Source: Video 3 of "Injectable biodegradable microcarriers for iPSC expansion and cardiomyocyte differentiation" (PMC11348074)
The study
The authors make porous PLGA microcarriers by thermally induced phase separation (TIPS; spheres sieved to under 250 µm), pre-condition them with vitronectin so that cells can attach, and test them as an injectable substrate for human induced pluripotent stem cells (episomal line) and cardiomyocytes derived from them (iPSC-CM).

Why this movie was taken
It is the last of three movies of iPSC-CM on TIPS microcarriers at successive culture times (7, 10 and 14 days); this one is labelled 14 days in culture. It is a single greyscale transmitted-light view with no fluorescent marker. The methods describe brightfield recordings at 60 frames per second for 30 s, but whether this short file (18 frames) keeps that rate is not stated. No clock or scale bar is visible. It is unclear whether these cells had been passed through a needle, or whether the 14 days count from seeding or from injection.

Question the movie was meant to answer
Do cardiomyocytes on the microcarriers show spontaneous contractile activity at this culture time, and if so, where in the field and with what timing?

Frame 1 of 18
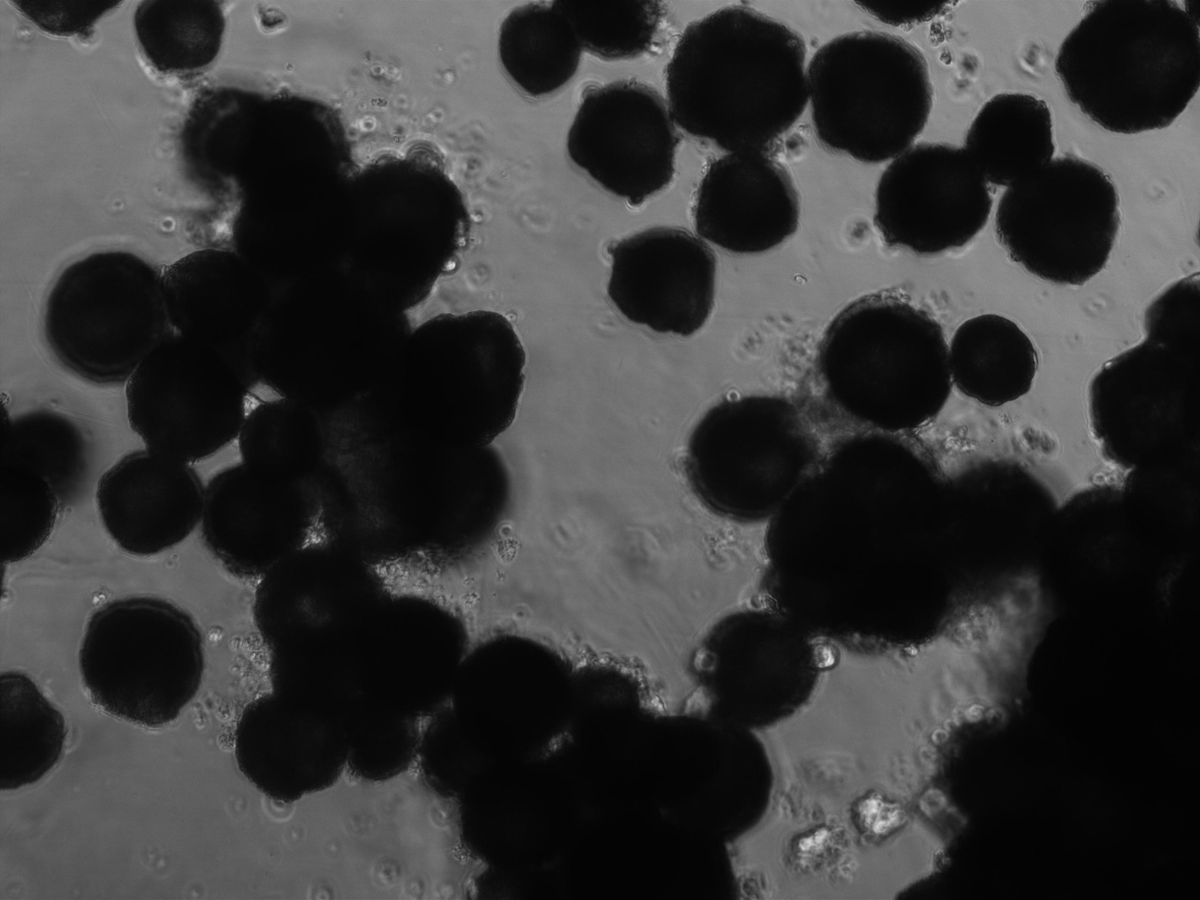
Cardiomyocytes derived from human iPSCs are growing here on porous PLGA microcarriers, whose vitronectin coating gives integrins a place to attach. The carriers look almost black, probably because their pores scatter the transmitted light, so cells show only at the rims, in the gaps between spheres and on the dish floor.

In iPSC-CM generally, immature pacemaker-like activity fires action potentials without a nerve. Calcium enters and triggers further release from internal stores, and sarcomeres shorten; gap junctions pass the excitation to neighbours. PLGA cannot contract, so a sphere that is rhythmically tugged and returned would report force from attached cells, and spheres moving together would suggest electrical coupling or simply a shared mechanical link.

At 14 days many carriers are gathered into multi-sphere aggregates, while others lie alone or merely touch. Granular, cell-like material fills several junctions, notably between the two spheres bordering the right of the central clearing, and probably binds them as tissue. Faint streaks on the floor between the aggregates may be spread cells or matrix. Bright, rounded bodies at some edges could be loosely attached or dying cells. One still frame cannot show whether this tissue is relaxed or contracting, or whether the bridging cells are cardiomyocytes; the following frames must test for beating.

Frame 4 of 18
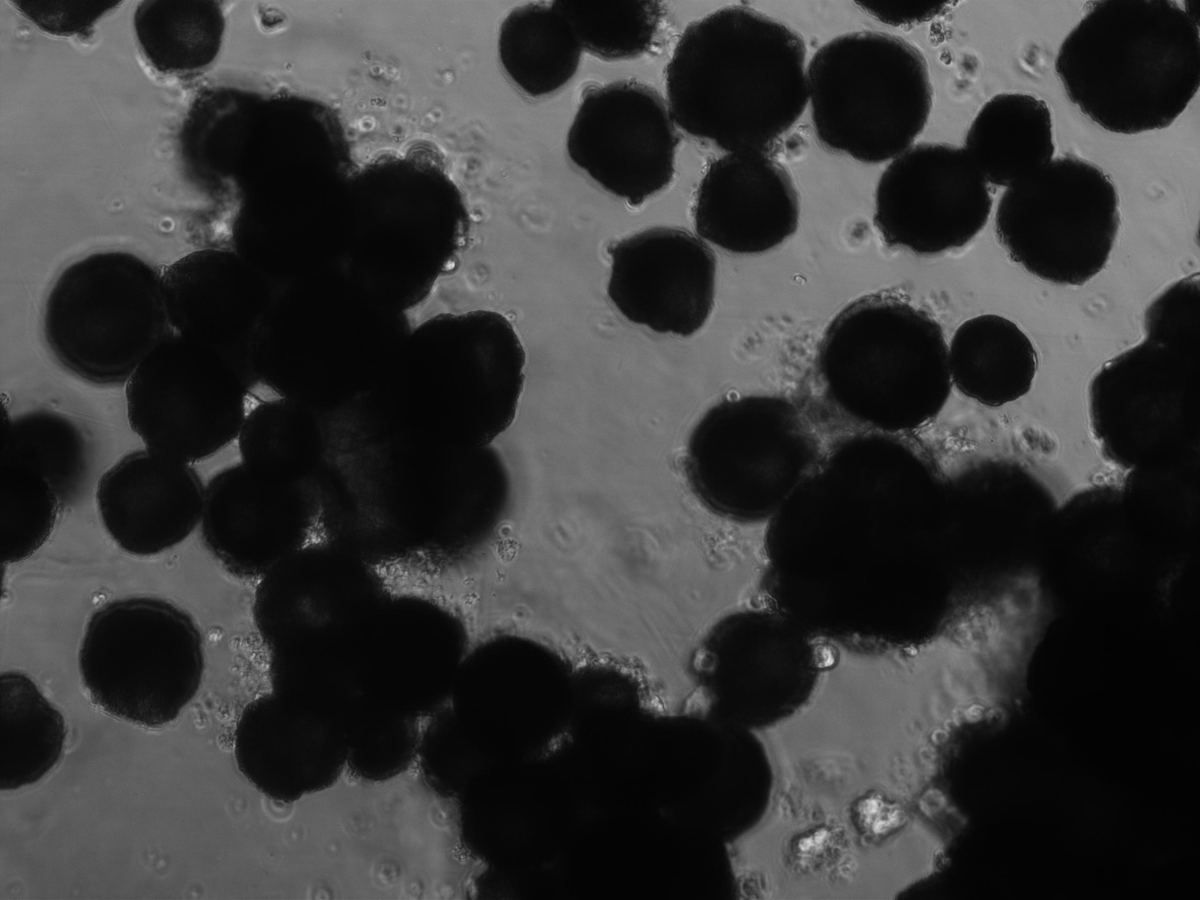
The upper part of the large aggregate appears to be finishing a relaxation as the movie opens. Its spheres ease away from the central clearing by less than a hundredth of a sphere diameter, mostly between the first two frames, and the motion fades by frame 4. The lower spheres, the loose carriers and the floor hold their places, so stage drift does not explain a local, decaying creep.

Muscle that is losing tension would let stretched tissue and carrier contacts recoil in this way, so the first frame probably catches the tail of a beat that began earlier. The motion is tiny, and slow settling of the spheres could look the same; only a pull in the opposite direction would show that this part is contractile.

No group visibly shortens here. The granular material bridging the pair beside the clearing shows no clear pull, and the later frames of this interval approach a resting position against which contraction can be judged. Cells hidden behind the opaque spheres may still be active without moving them.

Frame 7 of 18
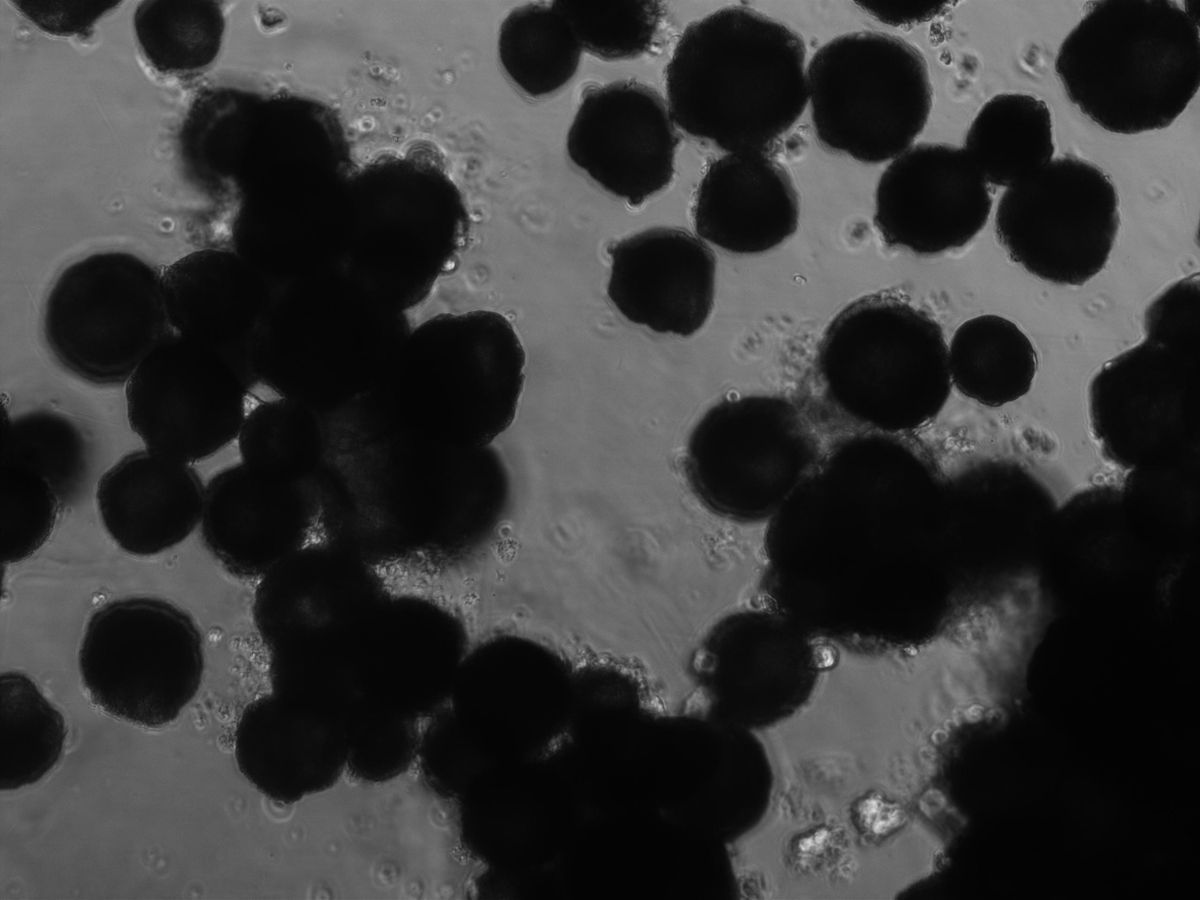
The group of spheres at the lower end of the large aggregate has probably begun to contract. The tissue is quiet through frames 5 and 6, then in frame 7 this group's outer spheres step away from the aggregate by about half a hundredth of a sphere diameter, and the outer edge of the joined chain beside them moves a little too. The upper aggregate, the granular tissue inside it and the bridged pair across the clearing stay almost at rest, so neither drift nor flow of medium explains the step.

Cardiomyocytes hidden in or beneath this lower group may be shortening first, perhaps because pacemaker-like cells lie there or excitation arrived there early. The movement is several times larger than the tremor of the preceding frames but still very small. A single step could also be a slip, so a return is needed.

The stillness just before it fits diastole. In single iPSC-CM a contraction alone lasts roughly 0.16 to 0.45 s (PMC3984432), so the quiet frames alone could not show inactivity if they were taken at 60 frames per second.

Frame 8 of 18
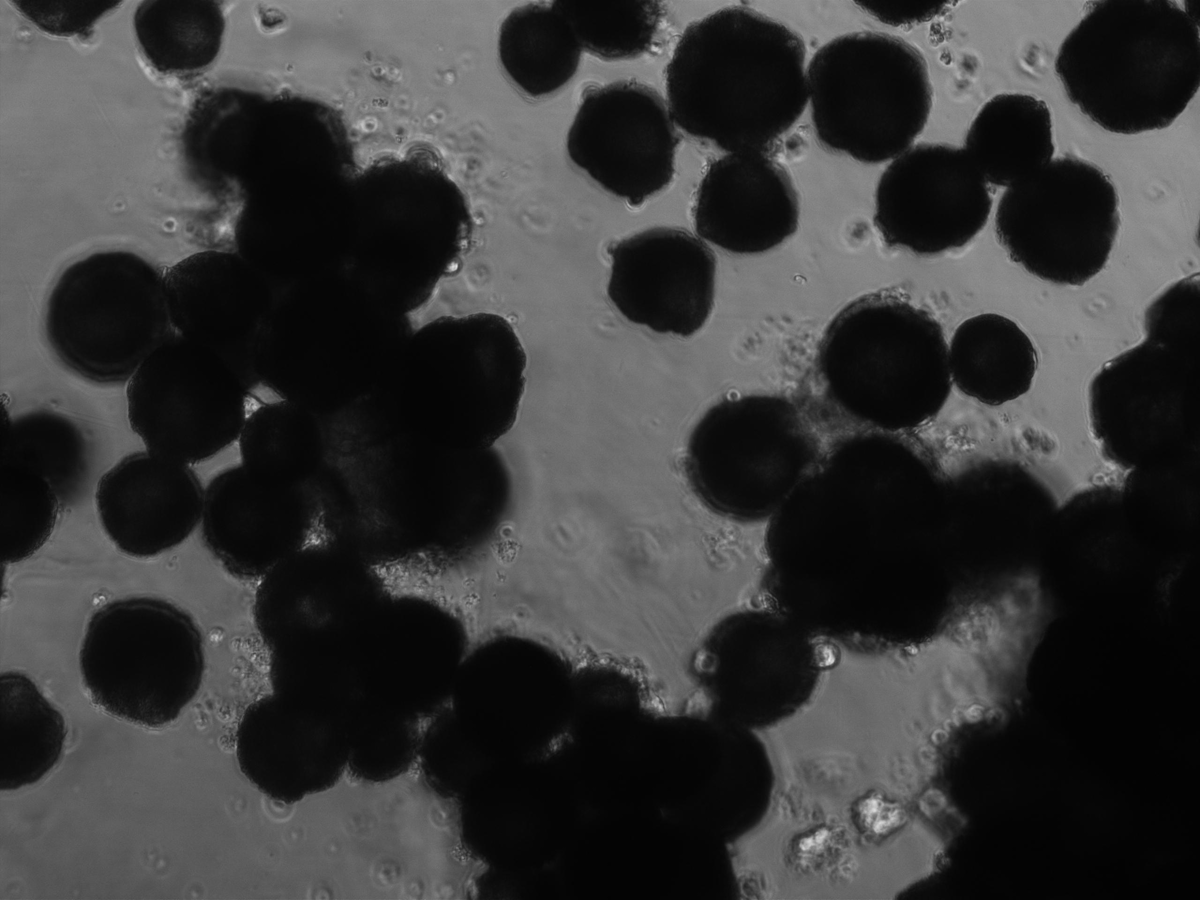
The cardiomyocytes of the large aggregate are now probably contracting together. Nearly the whole aggregate is displaced in one frame: its upper spheres swing toward the clearing, the ragged-edged sphere moves by about a fiftieth of a sphere diameter, and the granular tissue, the blurred sphere and floor cells beside it shift the same way. The lower group that moved first keeps its displacement. The loose carriers on the far side of the clearing stay put, which argues against stage drift or a general flow of medium.

PLGA cannot shorten, so muscle hidden within or beneath the aggregate is the likeliest source of the pull. Calcium-triggered sarcomere shortening would load the junctions and drag the passive spheres. A lower group that moves one frame ahead of the upper spheres suggests spread of excitation or of pull through the aggregate, but one contracting patch could also drag the rest.

Tension reaches beyond the aggregate. The lone sphere below is nudged toward it, and the bridged pair with its cluster lifts slightly, by under a hundredth of a sphere diameter. Cells and matrix on the floor or the chain of spheres may carry that load, or muscle there may be starting weakly.

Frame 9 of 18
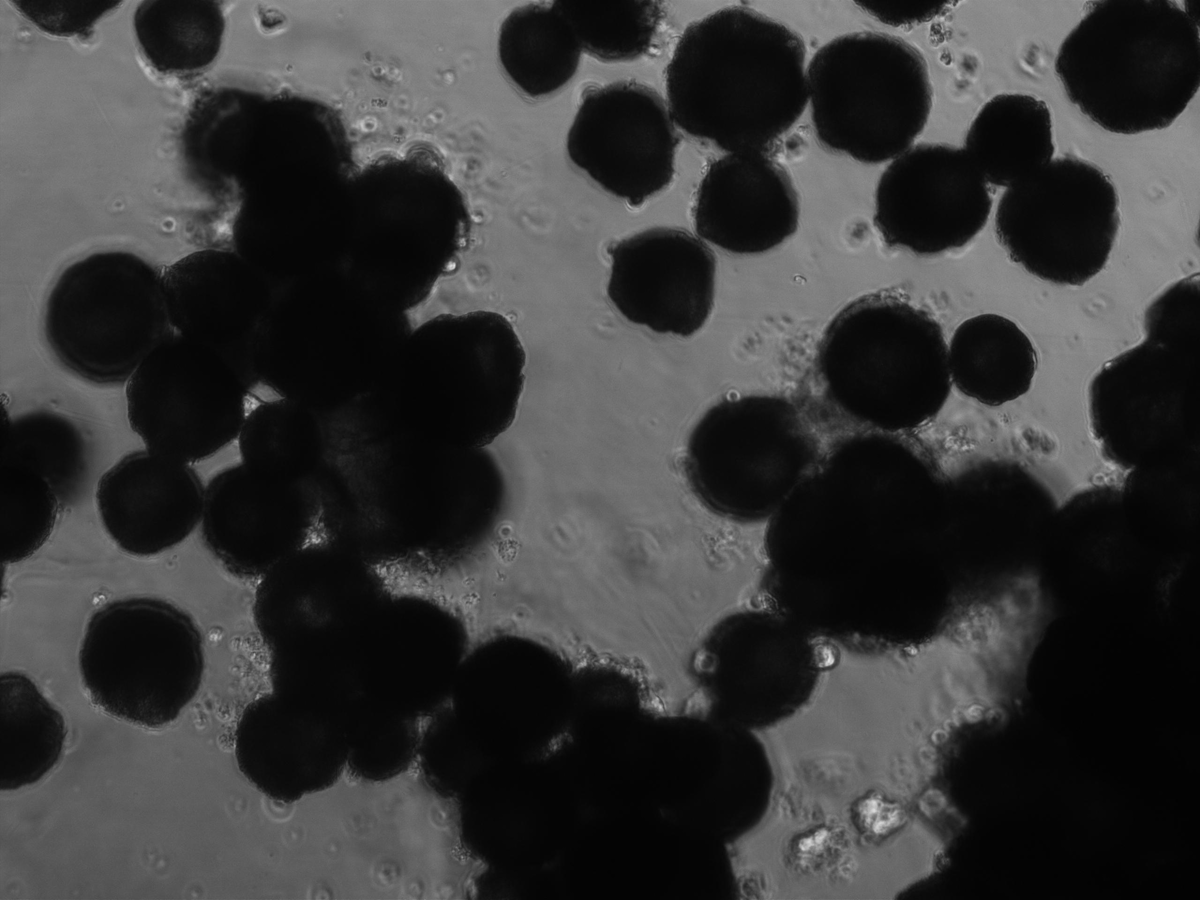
Most of the large aggregate is already relaxing, while one patch of its tissue pulls harder. The upper spheres, the ragged-edged sphere, the lower group and the floor cells move back together over most of the distance they were displaced one frame earlier. In the same frame the blurred sphere on the clearing-facing side goes the other way, drawn inward past its resting place by about a thirtieth of a sphere diameter, toward the translucent granular tissue beside it, which looks slightly narrower.

The rapid return makes a beat much likelier than a one-way slip for the aggregate as a whole. Cardiomyocytes in or behind the translucent tissue are probably shortening later than the rest, so excitation may have reached them late, or they may have been stretched first and then taken up the load as their neighbours slackened. The sphere is out of focus, so some of its displacement may be tilt.

Across the clearing the pair stays slightly lifted. A sphere at the far edge of the field also twitches by about a hundredth of a diameter, with the cells on the floor beside it, which suggests another small active site.

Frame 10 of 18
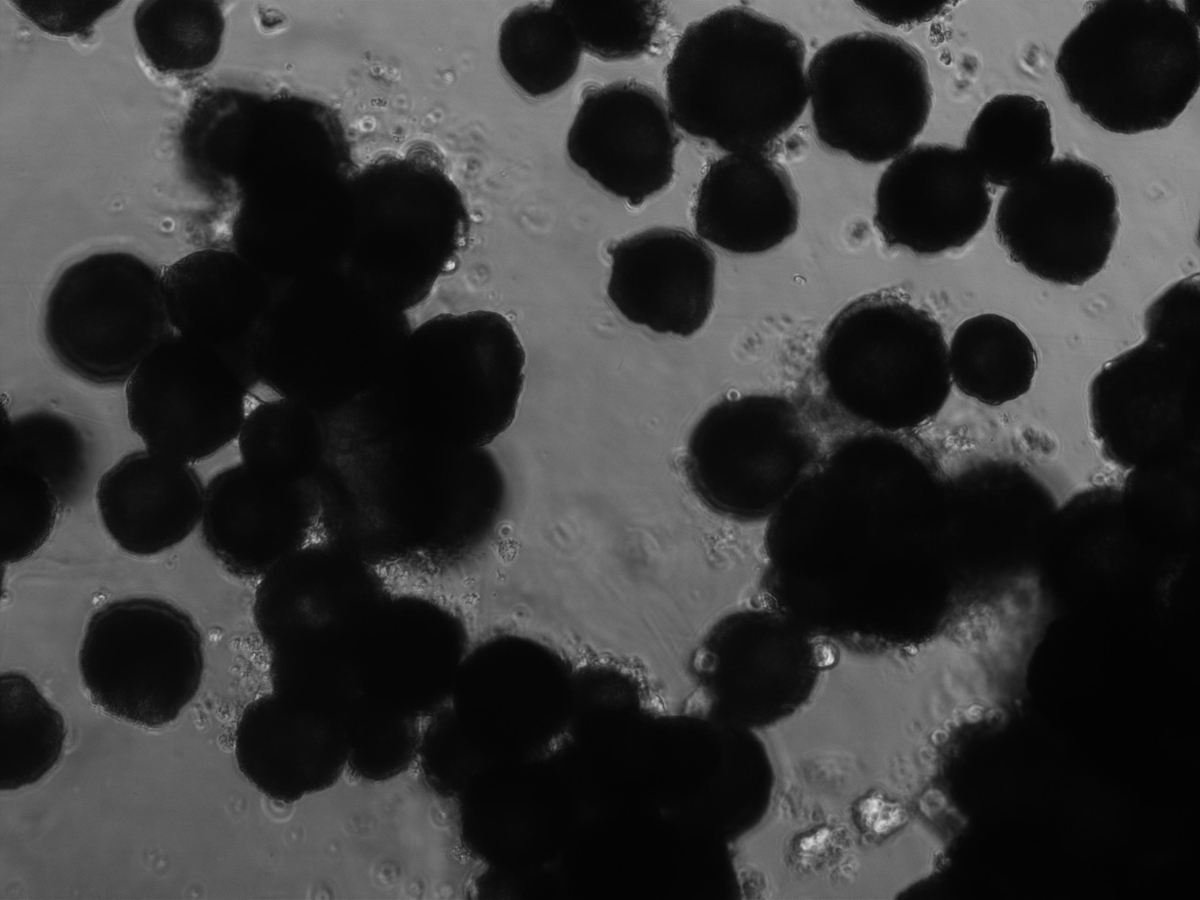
The upper aggregate completes most of its relaxation while the patch beside the blurred sphere stays contracted. The upper spheres ease the last part of the way back from the clearing, and the ragged-edged sphere is already at its resting place. The blurred sphere, by contrast, keeps most of its inward displacement, as muscle near peak shortening would hold it while stretched tissue and carrier contacts balance its force.

Activity now appears at a third place. The outer end of the sphere chain, with the bright cell masses on the floor beside it, shifts by about a hundredth of a sphere diameter, and the cluster and bridged pair lift a little further with it. Cardiomyocytes in the dense pack of spheres there are probably pulling, because the loose carriers stay still. The small far-edge sphere that twitched one frame ago has nearly returned.

The field therefore moves in patches at slightly different times. Either excitation is spreading slowly through connected tissue or several groups pace themselves; the displacements cannot distinguish these.

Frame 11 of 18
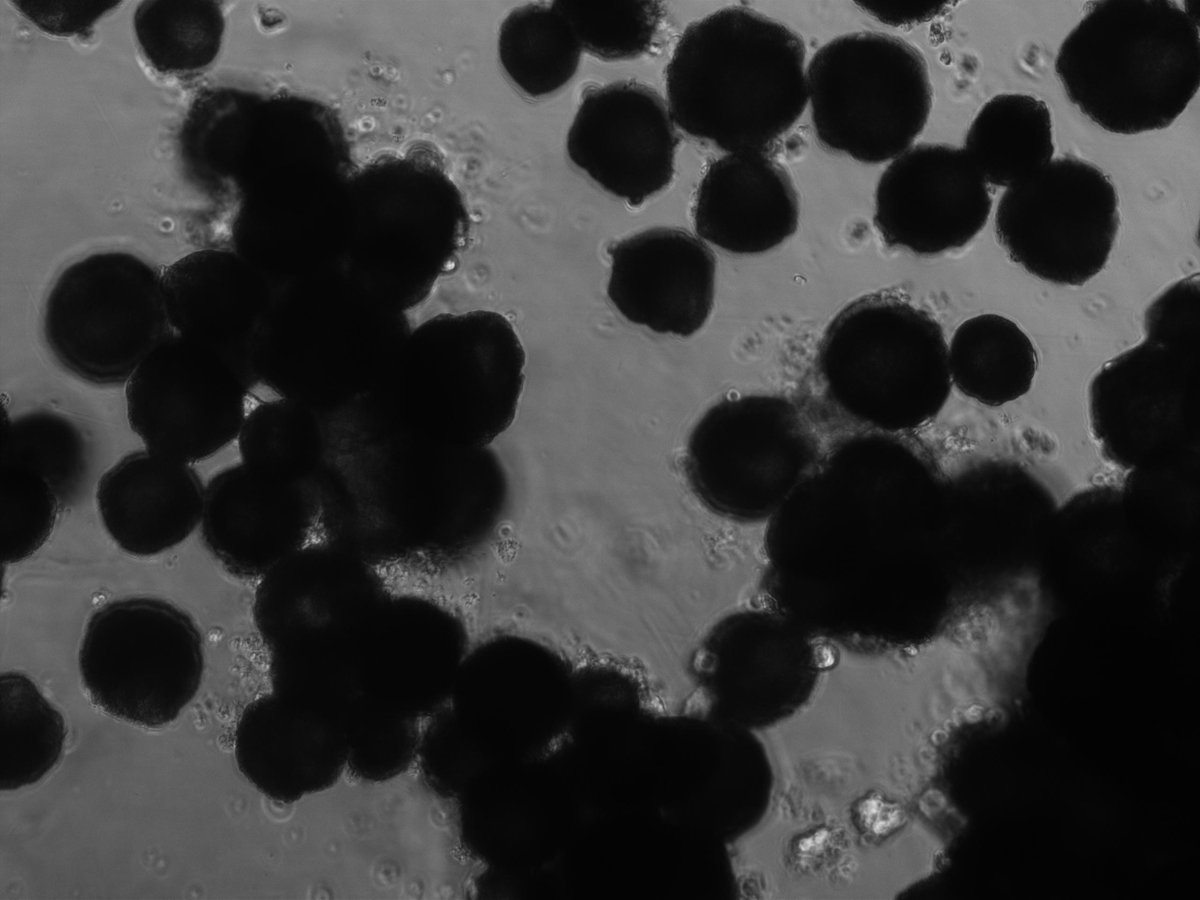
The muscle pulling on the blurred sphere is now relaxing. Its clearing-facing edge moves out by more than half of the distance it had been pulled inward, while the ragged-edged sphere above it rests. The third site relaxes in the same frame: the outer end of the chain and the bright floor cells beside it spring back after one frame of displacement, and the bridged pair sinks part of the way from its lifted position. The loose carriers do not move, so drift or flow does not explain these reversals.

In cardiomyocytes generally, relaxation follows as SERCA returns calcium to the internal stores and the sodium-calcium exchanger expels it. Cross-bridges then detach, and stretched matrix and carrier contacts can recoil, pushing the passive PLGA spheres outward.

Pull and return have now been seen in the upper aggregate, at the chain and, in large part, at the blurred sphere. That weakens the idea of a one-way slip and favours contraction cycles, with the blurred sphere's patch slower to let go than its neighbours.

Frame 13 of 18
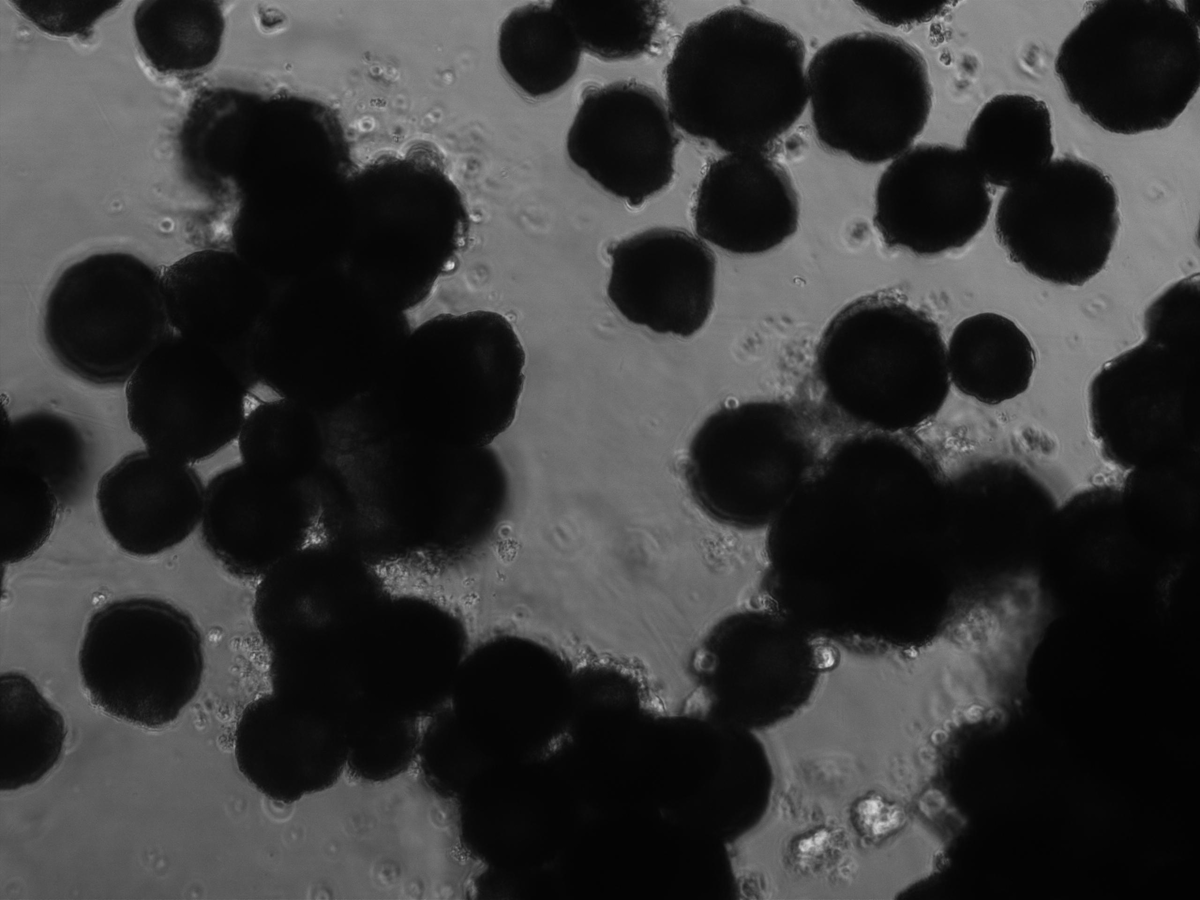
Cardiomyocytes at the bridged pair across the clearing have probably begun a strong contraction of their own. In frame 12 the pair settles most of the way back from its small earlier lift. In frame 13 its nearest sphere drops toward the large cluster below it by about a twentieth of a sphere diameter, the largest movement so far, carrying the rounded body on its rim. Its partner and the small sphere touching that partner shift toward the clearing, while the loose carriers above barely move, so drift is unlikely.

The granular bridge does not clearly shorten; the pair pivots around it. Muscle at the contact with the cluster, or hidden beneath, may therefore be pulling while the bridge transmits the load.

The large aggregate stays quiet during this pull, and its blurred sphere has recovered most of its resting position by frame 12. The pair therefore contracts about five frames after the aggregate did, when that tissue is largely relaxed. Separate pacemaker tissues could explain this, as could delayed conduction through unseen cells. A single lag cannot distinguish them, and recoil of the pair has yet to confirm a beat.

